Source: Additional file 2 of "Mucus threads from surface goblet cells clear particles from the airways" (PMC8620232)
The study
The authors examine the origin, structure and behaviour of different forms of airway mucus in live tracheal and bronchial explants from newborn wild-type piglets, newborn CFTR-null (cystic fibrosis) piglets and weaned pigs, using video microscopy, Airyscan imaging and electron microscopy, plus bronchoscopy in live pigs.

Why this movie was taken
It is part of the basic description of mucus bundles. A wild-type weaned pig airway (distal trachea/proximal primary bronchi) was opened, pinned flat with the mucosal surface up and kept at 37 °C with a small volume of oxygenated Krebs-glucose buffer. The stage was tilted 20 degrees, cephalad end uppermost, so that most fluid drained off. Alcian blue, a cationic dye, colours mucus blue; normal mucus is otherwise transparent. The reddish features are not identified by the paper. Single panel, white-light colour time-lapse through a stereo microscope at low resolution. It covers 13–18 min of the recording (Additional file 1 covers 0–5 min on the same explant) and plays at 16× normal speed. No printed clock or scale bar.

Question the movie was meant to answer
How does the Alcian blue-stained mucus on the airway surface behave over time, in position, shape and arrangement?

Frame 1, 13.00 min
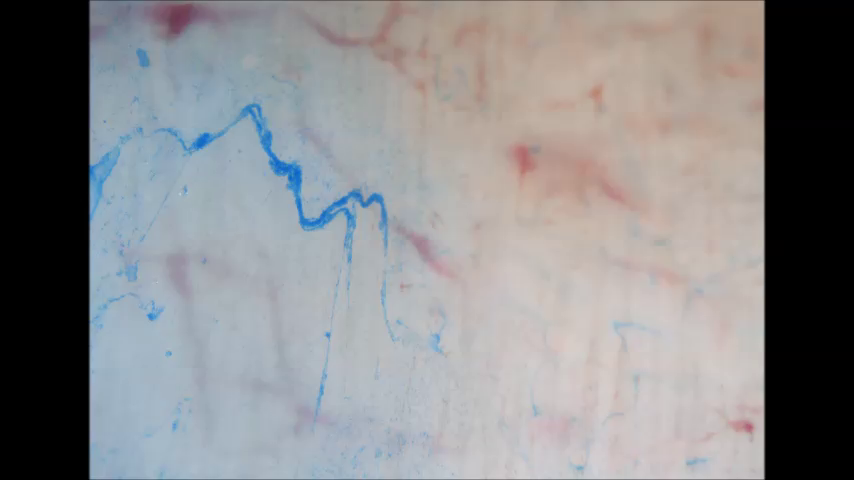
This is living airway lining, whose ciliated cells normally beat together to sweep mucus toward the larynx. Goblet cells in the surface epithelium and submucosal glands supply the mucins; in newborn piglet trachea, other work shows MUC5B bundles appearing at gland openings with a coat of goblet-cell MUC5AC (PMC5596833). Alcian blue binds the negatively charged sulfate and sialic acid groups on these glycoproteins, so staining reports where mucin is concentrated, though not which mucin or cell it came from. With the explant tilted and most fluid drained, the movie asks whether the cilia can carry mucus against gravity, and whether it moves as a sheet, as separate pieces or as linked structures.

At 13 min, the stained mucus is gathered mainly into one long, kinked cord, with flecks and small clumps scattered over otherwise weakly stained mucosa. The cord varies in thickness and in places splits into parallel filaments, suggesting that several strands have joined into a bundle. Thin, nearly straight threads run from its bends; their straightness suggests tension between the cord and an attachment or drag point, perhaps a gland opening. A single frame cannot show movement, so active cilia, anchoring and which end is moving remain to be tested.

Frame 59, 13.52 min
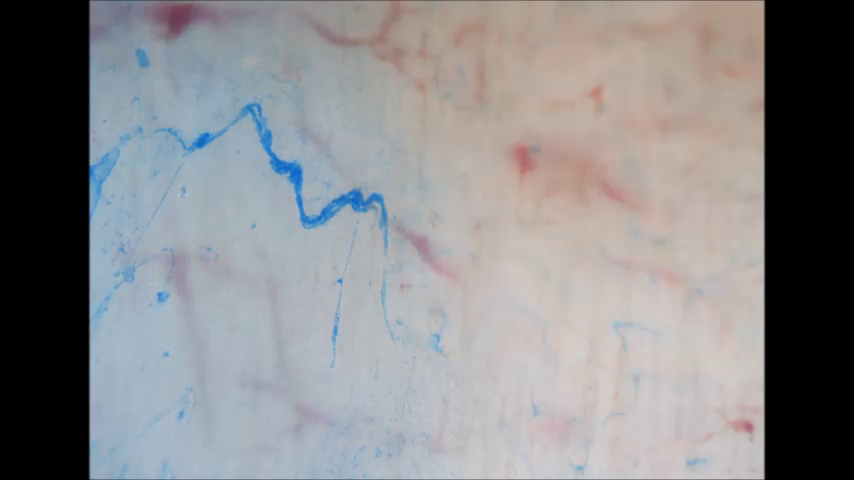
The cord stays almost in place while looser mucus travels toward it and joins it, so different parts of the same mucus network move at very different speeds. The beaded thread below the cord advances steadily, its free lower tip moving only slightly farther than its bead, while the thicker strand hanging beside it folds up into the cord, which becomes more compact there. This even pace, with little shortening between bead and tip, fits cilia carrying the thread. The thin stretch between bead and cord also shortens, yet stays straight where a thread simply pushed from behind should buckle, so a pull from the cord side may contribute. If the cord lies on the headward side, as seems likely, this transport also runs uphill, which drainage cannot explain.

The cord is probably held back by its attached strands; its other descending limb does not move. On the far side, the arch of mucus does not break. The coil of mucus between its limb and its end clump pays out headward into a new, taller crest, with a faint thread still joining it to the limb behind. The end clump itself creeps the same way at a slow, even pace, so the crest and clump of one piece travel at very different speeds.

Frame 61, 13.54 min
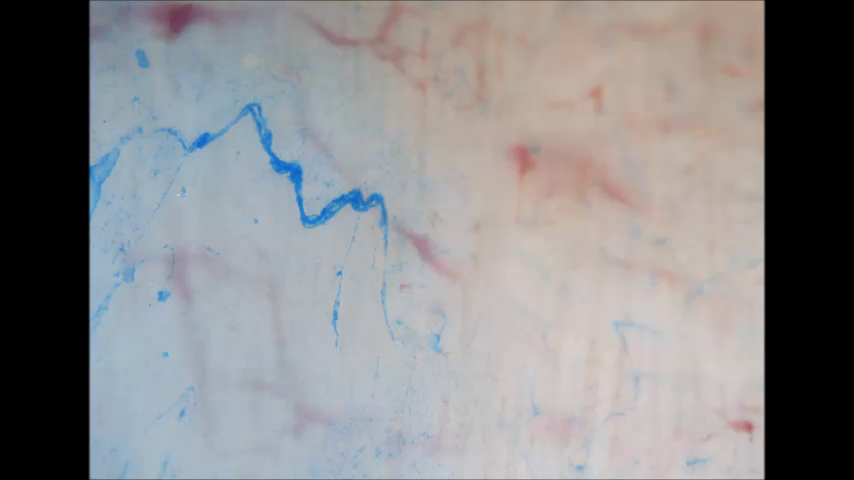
The beaded thread suddenly speeds up toward the stationary cord and no longer moves as a unit. Its free tail, which had kept close to the bead's pace, jumps forward several times faster and covers more than twice the bead's distance, so the tail shortens and develops a slight bend. The bead lurches forward too. A weak, unseen hold or drag on the free end has probably let go. The earlier argument against recoil, based on little shortening between bead and tip, therefore no longer holds for this stretch: stretched mucus may be retracting, or cilia may be driving a freed tail into a bead slowed by greater drag. The new bend suggests slack and slightly favours ciliary pushing, but does not settle it.

A small fleck with no visible link to the cord also drifts the same way, more slowly than the bead. This supports ciliary transport, although an unstained mucus link could be pulling it. Other nearby clumps hardly move, so probably they are tethered to the surface or the ciliary drive is uneven. The cord and its other hanging limb keep their shape, consistent with restraint by attached strands.

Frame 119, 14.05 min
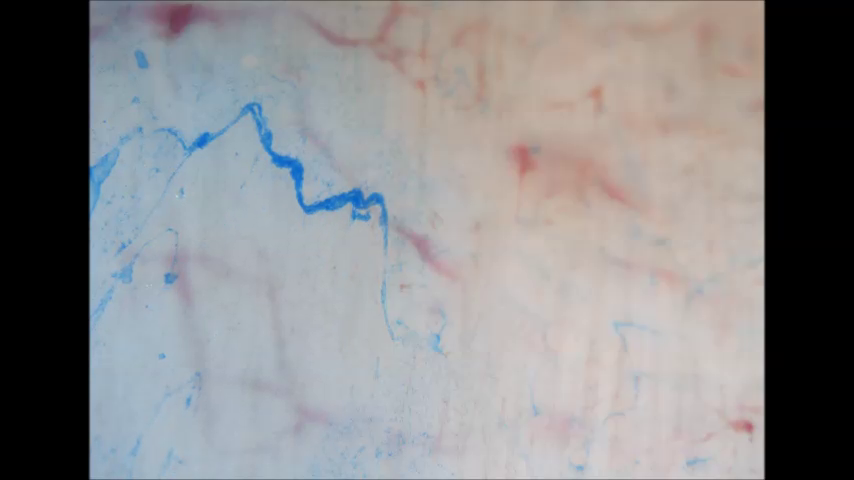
The cilia now appear to be the main drive for the beaded mucus thread: its free tail catches up with the bead, folds into a hook and shortens before the whole piece reaches the cord. A strand merely drawn in by elastic recoil should trail straight, so this folding strengthens the case for pushing from below, although contraction of the mucus could contribute. Once against the cord, the piece slows and packs into a small clump, so the cord collects arriving mucus. A faint filament with no visible link to the cord also travels the same way.

As the piece lands, the cord's lower bend yields in that direction while its apex and long hanging limb stay put, so only part of the bundle is free to move. Near the far edge, the arch's crest and the clump at its end now advance at nearly the same rate, keeping the limb between them about the same length. The clump holds the slow pace it had in the first half minute although the crest has slowed from its early surge, so the two ends seem to be driven separately rather than one hauling the other.

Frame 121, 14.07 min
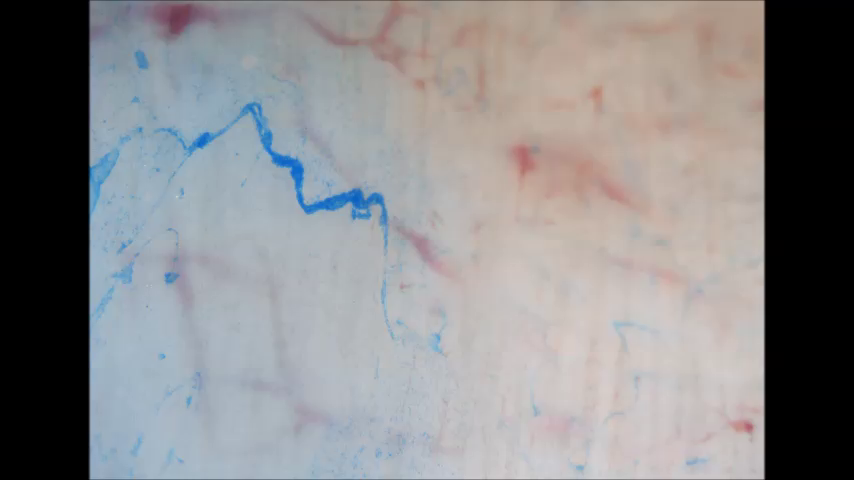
The mucus network barely changes over this interval of about one second. The main cord, its hanging limb and the small clump packed against it keep their positions and shape, and the arched strand with its end clump shows no clear advance. Such a short pause cannot tell whether the cilia have slowed, because slow transport would be hard to see over this time. It does show that nothing recoiled quickly and that the newly collected mucus stays with the cord.

Several thin threads look fainter or interrupted, including the one descending from the cord and the outer limb of the arch. They probably have not broken, because faint detail also softens elsewhere through video compression, and neither the cord nor the attached clumps jump or spring back as they might if a taut link gave way. The threads may therefore still be restraining the cord, although this frame does not test that.

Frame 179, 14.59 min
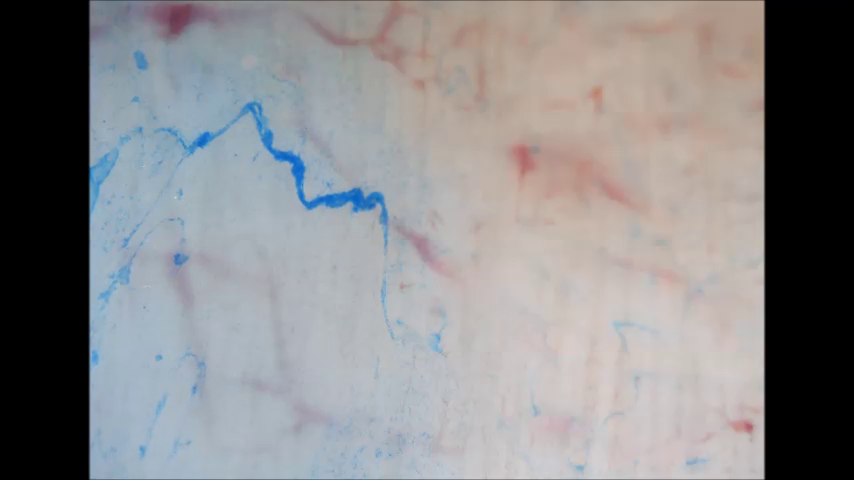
The cilia still seem to be carrying loose mucus headward while the cord holds its place and consolidates what it has gathered. The clump delivered earlier beneath the cord flattens into it early in this interval, until the two can no longer be told apart. Nearby, the cord's lower bend yields only slightly and its apex and hanging limb stay put, so the bundle still appears restrained.

The arched strand and its end clump advance steadily, but the clump now moves nearly twice as far as the arch's crest, shortening the limb between them. The clump has hardly changed pace; it is the crest that has slowed. Ciliary pushing on the clump against a slowed crest explains this best, since a clump drawn in by the shortening limb should not keep so constant a speed, though elastic shortening cannot be excluded. A curled filament farther back also moves forward. A neighbouring isolated fleck gains nothing headward and instead slides slowly sideways, so it is not fixed but seems poorly coupled to this transport.

The thread descending from the cord and the arch's outer limb are traceable again, supporting the earlier view that they had not broken.

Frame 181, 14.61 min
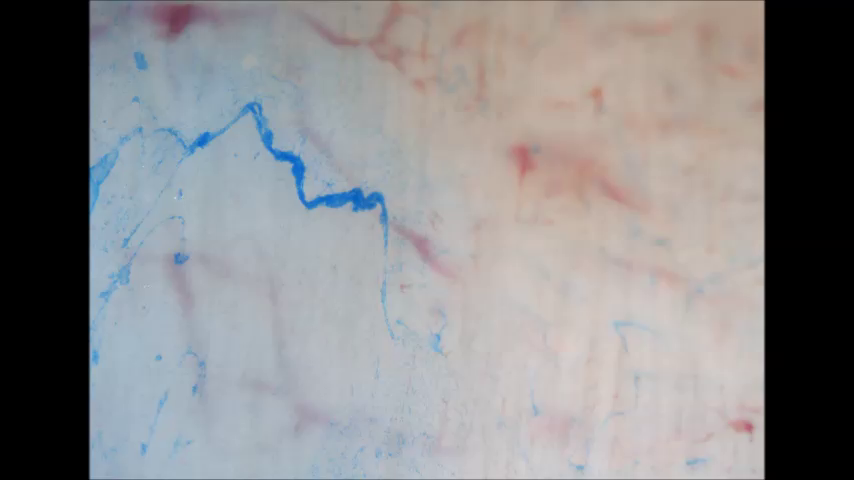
The mucus network holds its arrangement over about one second, with no clear transport, joining or breakage. The cord keeps its bends and hanging limb, and the clump it absorbed has not separated again. The arched strand, its end clump and the curled filament farther back shift no more than the frame-to-frame flicker, and the limb between crest and clump keeps about the same length.

This does not mean that the cilia have stopped: at the pace of the preceding half minute, one second of transport would be barely detectable. The lack of any snap does show that no taut link let go here, and it fits a slow, gradual drive better than sudden release of stored tension. It cannot separate ciliary pushing from slow elastic shortening as the reason the end clump was catching up with the crest. Small differences in how beaded or continuous the thin strands look are probably compression.

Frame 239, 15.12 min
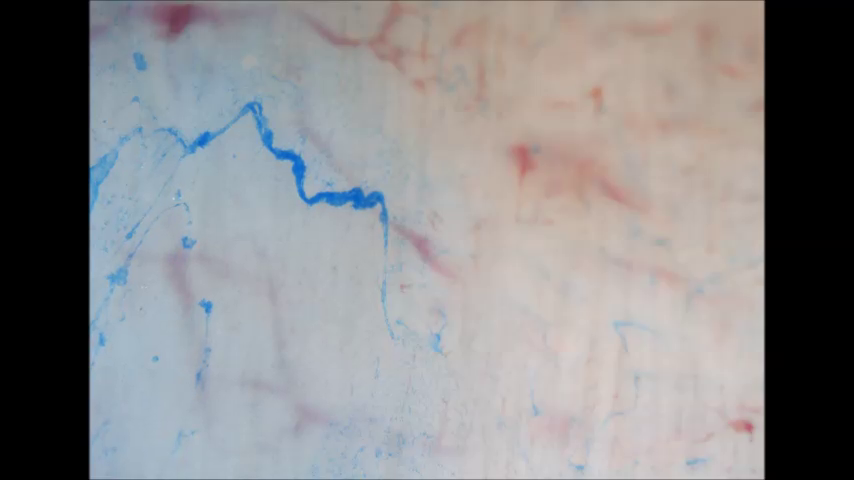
Fast-moving loose mucus now links with slower mucus and stretches it, a small-scale version of how the cord may gather material. A separate strand travels headward as a unit until, just before its front meets the curled filament, its rear end nearly triples its pace, as the beaded thread's tail did; drag behind it has probably let go. Within about ten seconds the strand packs down into a dense clump at the filament's crest. The clump then presses on more slowly while the filament's tail lags. The curl between them opens into a thin, straight, lengthened thread, so the thread is probably under tension and holding the clump back.

This favours ciliary drive: the thread's recoil would pull the clump backward, so its advance needs a push from below, or an unseen link ahead. The strand's earlier folding could still include elastic shortening.

A nearby fleck makes no headward progress but keeps sliding slowly sideways, which fits poor coupling to the cilia better than firm tethering. The arch's crest and end clump now advance at similar rates, so the clump is no longer clearly catching up. The main cord barely moves, which still fits restraint.

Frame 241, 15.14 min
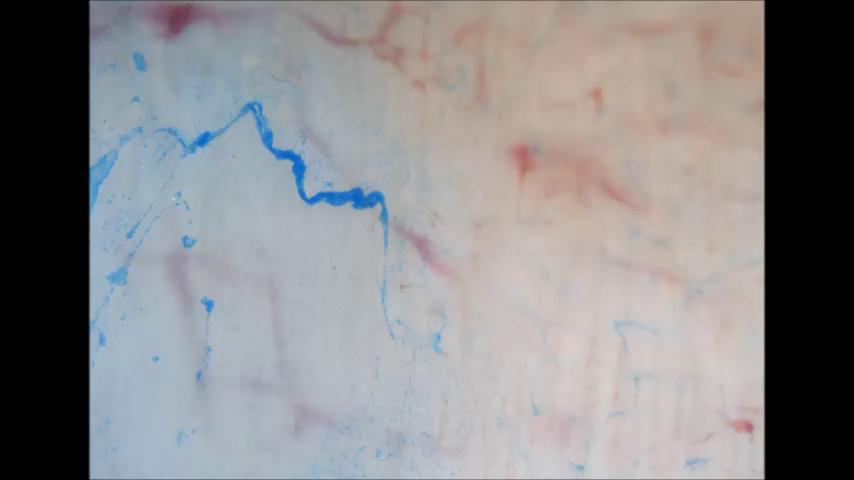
The mucus network keeps its arrangement over about one second, with no clear joining, breakage or recoil. The newly packed clump stays attached to its trailing filament by the straight thread, and any headward shift of the two is too small to separate from frame-to-frame flicker. If that thread is under tension, as seems likely, the load is still being balanced: the clump has not been drawn back and the link has not let go. Continued ciliary push against the filament's drag would do this, but so short an interval cannot measure it or exclude a slow elastic contribution.

The main cord, its hanging limb and the arch with its end clump also hold their shape, which fits restraint of the cord without testing it. The thread descending from the cord looks patchier again, but compression probably explains this, since nothing attached to it springs away.

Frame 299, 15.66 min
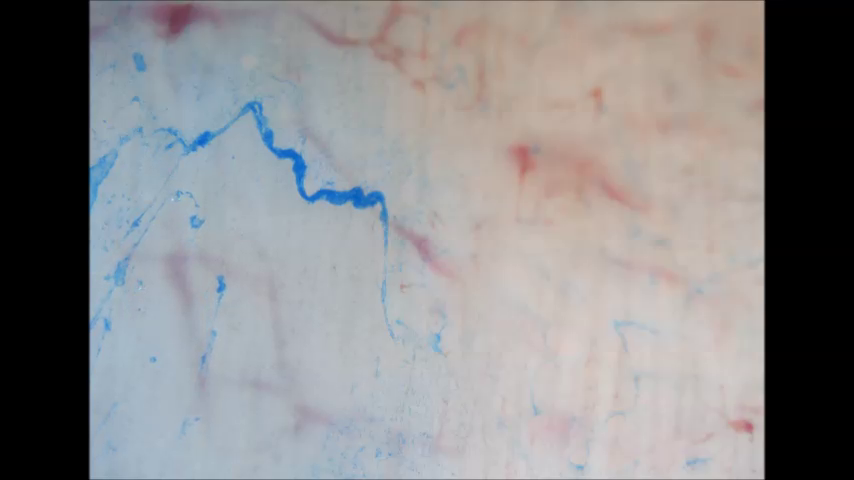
The cilia still appear to carry loose mucus headward at a pace set by its links and by obstacles on the surface. The packed clump moves ahead first, drawing out its thread and becoming narrower along it, then nearly stalls while the trailing filament keeps advancing and closes some of the gap. This alternation fits a stretchy mucus tether: ciliary push on the clump loads the thread, and the tension then slows the clump and helps pull the lagging filament. Cilia beneath the filament may also drive it.

The arch's crest runs up against a stationary fleck beside the cord's far end and drapes over it, kinking there and advancing only slowly. It is probably snagged on mucus fixed to the surface, with the outer limb possibly adding restraint. The end clump keeps its usual pace and so catches up with the crest. Their limb shortens and bows rather than tightening, favouring a clump pushed from below over one hauled on a taut strand, though slow contraction remains possible.

Other strands farther back also advance, while the isolated fleck makes no headward progress and the main cord stays put, still apparently restrained.

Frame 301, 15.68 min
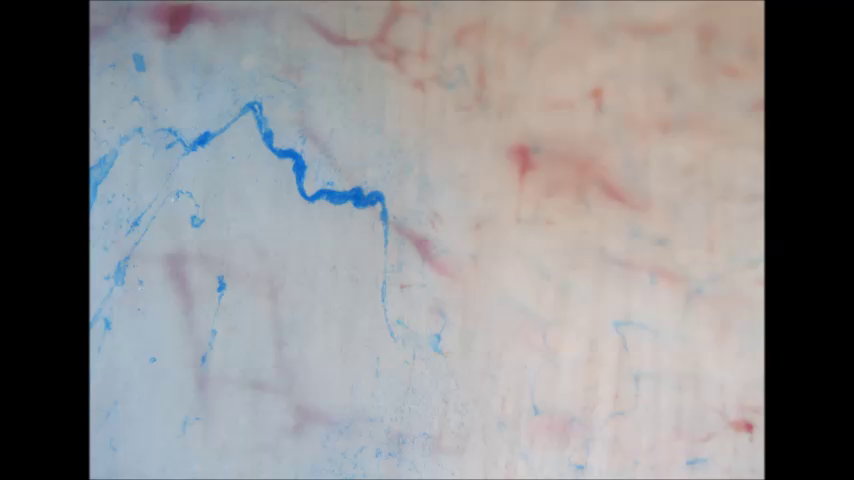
The mucus network holds its arrangement over about one second, with no clear transport, joining or breakage. The packed clump, its thread and the trailing filament shift no more than the frame-to-frame flicker, so this interval cannot show whether the filament is still closing on the stalled clump. The thread still joins them without snapping or recoiling, which fits a slow balance between probable ciliary push and drag from the linked mucus.

The limb between the arch's crest and its end clump looks more continuous and the clump more clearly hooked. Because neither end has moved, this is probably a faint strand resolved better after compression rather than a new link, and it supports the view that the two are joined. The thread descending from the cord fades in places, but nothing attached to it springs away. The main cord and isolated fleck stay put, consistent with restraint or weak local drive, though one second cannot separate these.

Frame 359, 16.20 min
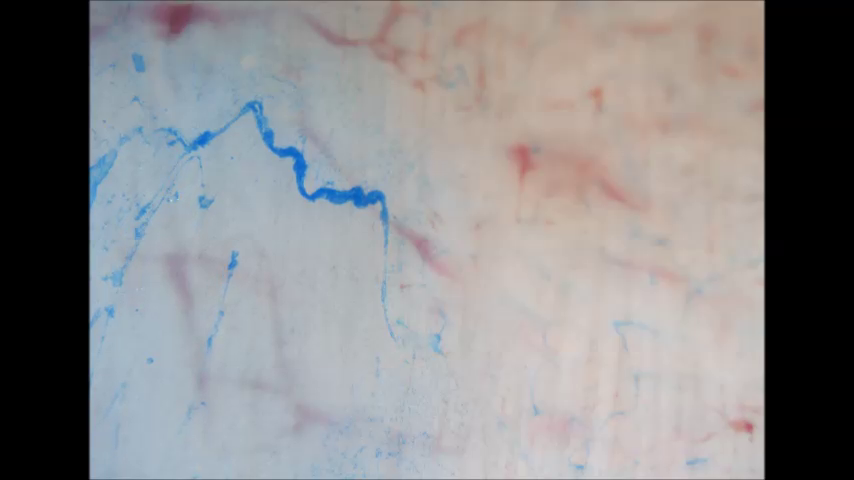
The cilia still appear to carry loose mucus headward, but twice the arch gains speed as a restraint is lost. First its crest slips off the stationary fleck on which it had been draped, rounds out from a sharp kink and speeds up. Then, in the last two seconds or so, dense mucus far back on the outer limb pulls away from the clump there and jumps forward, drawing out the limb between them, while the clump stays behind. The crest comes right up to the bend on the cord's far side. The outer limb had therefore also been holding the arch, and the jump suggests stored elastic tension, which steady ciliary transport would not release so suddenly. A tiny loose piece passing alongside travels several times faster than the arch's end clump, as expected where mucus has no links to slow it.

The end clump does not respond: it keeps the same slow pace before and after the crest speeds up, although its limb straightens, lengthens and thins. It is therefore probably not being towed, which fits direct ciliary carriage.

The packed clump, previously stalled, advances again and outpaces its filament, modestly stretching their thread. The isolated fleck makes no headward progress, and the main cord stays put, still apparently restrained.

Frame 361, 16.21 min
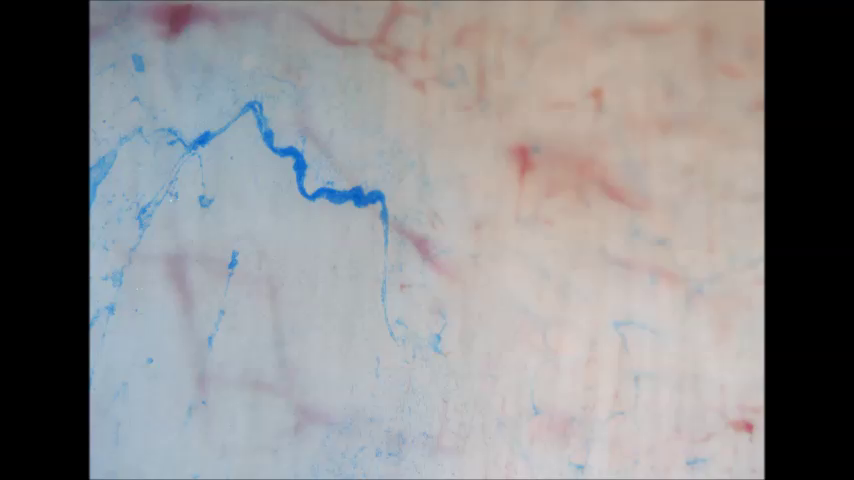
The outer limb of the arch is still settling after its sudden release. Within about one second, the dense mucus on its lower part shifts a little farther headward and packs against the clump on the neighbouring thread that descends from the cord, so two clumps become one loose cluster. The clump left behind does not move. Nothing else nearby keeps pace, so this local speed fits leftover elastic shortening, or mucus freed from drag, better than a general rise in ciliary drive.

Behind the cluster, the limb has thinned to a kinked thread that still appears to reach the stationary clump, so the two pieces have pulled apart without fully separating. The kinks suggest the thread is slack and no longer a strong restraint, though compression could exaggerate them.

The crest stays against the bend on the cord's far side instead of springing back, but fusion remains unproven. Its end clump, the packed clump and the main cord hold their positions.

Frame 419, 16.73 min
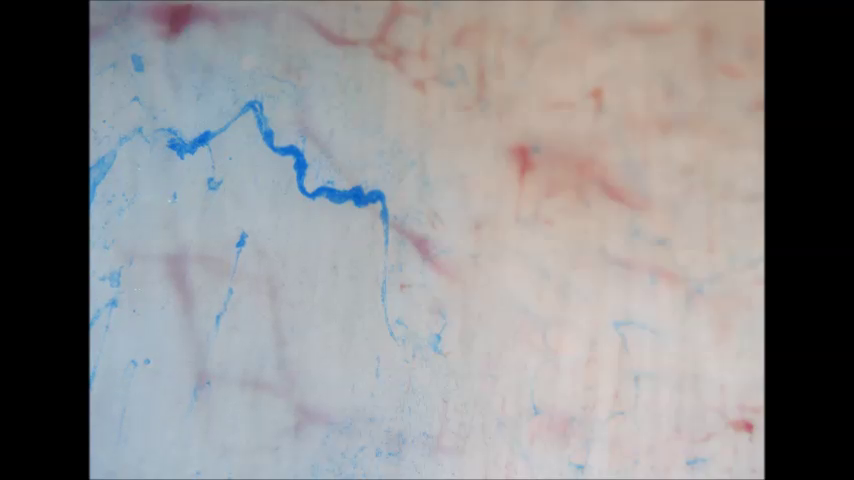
The cord gathers in the whole outer limb of the arch, together with the neighbouring thread that descended from its far-side bend. The kinked thread behind the limb's loose cluster parts within a few seconds: its freed end draws up into the cluster while a short stub stays on the stationary clump. The freed tail then advances at a fairly even pace for a little over 20 seconds, shortening and thickening until it packs into a dense, frayed clump against the far-side bend. Leftover recoil should be fastest at first and then die away, so this sustained approach favours cilia pushing the tail against a held front, as with the beaded thread, though slow contraction of the mucus could help. A fragment left beside the limb's path stays behind.

The main cord does not move headward after these links are lost, so neither was its main restraint; that probably lies in its other attached strands. The arch's end clump keeps its pace and catches up again, shortening its limb. The packed clump and filament advance together at nearly constant spacing, suggesting balanced drive and drag. The isolated fleck still makes no headward progress, even as another small piece draws level with it.

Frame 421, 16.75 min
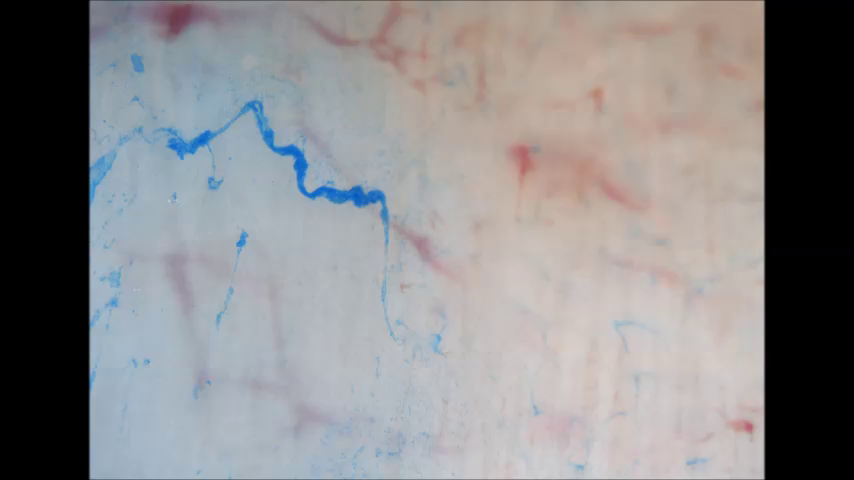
The mucus network holds its arrangement over about one second, with no clear transport, joining or breakage. The frayed clump that the cord has just gathered from the arch's outer limb keeps its place and outline against the far-side bend and does not slide or spring back. Whatever stretch remained in that limb has therefore probably relaxed, and the new mucus is held at least by adhesion or entanglement, although true fusion is still unproven.

The limb from the cord to the arch's end clump looks more continuous, but the clump has not measurably moved, so a faint strand is probably just better resolved. The packed clump and its filament keep their spacing, their thread intact. The wispy tail behind the filament fades, probably through compression, since the filament does not jump forward as it might if a taut tether had parted. One second is too short to show whether ciliary transport continues.

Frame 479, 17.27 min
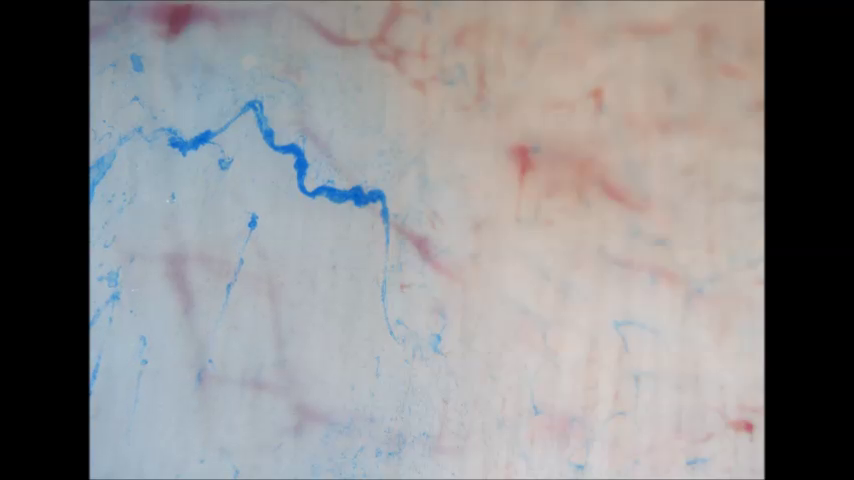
The cilia are probably pushing mucus directly, because the arch's end clump approaches the held cord without following its own limb. It moves headward and sideways by almost exactly the same distance and direction as the unconnected packed clump, while the limb shortens and bows. Elastic contraction alone should have drawn the clump along the limb toward its attachment, and would not match it to an unlinked neighbour, so the slow-contraction alternative weakens here, though an unseen link cannot be excluded.

The packed clump's filament now travels about 1.4 times as far as the clump, shortening the thread between them. Their earlier constant spacing was therefore only temporary. Recoil of the thread, ciliary push under the filament, or both could close this gap. Behind the filament, a wispy tail is drawn out toward the slower pieces that follow, and a small fleck there advances steadily as if towed, so a weak rear link probably persists.

A small piece passes the isolated fleck, which still makes no headward progress and only slides slowly sideways, as poor ciliary coupling would predict. The main cord remains restrained and keeps the frayed mucus it gathered.

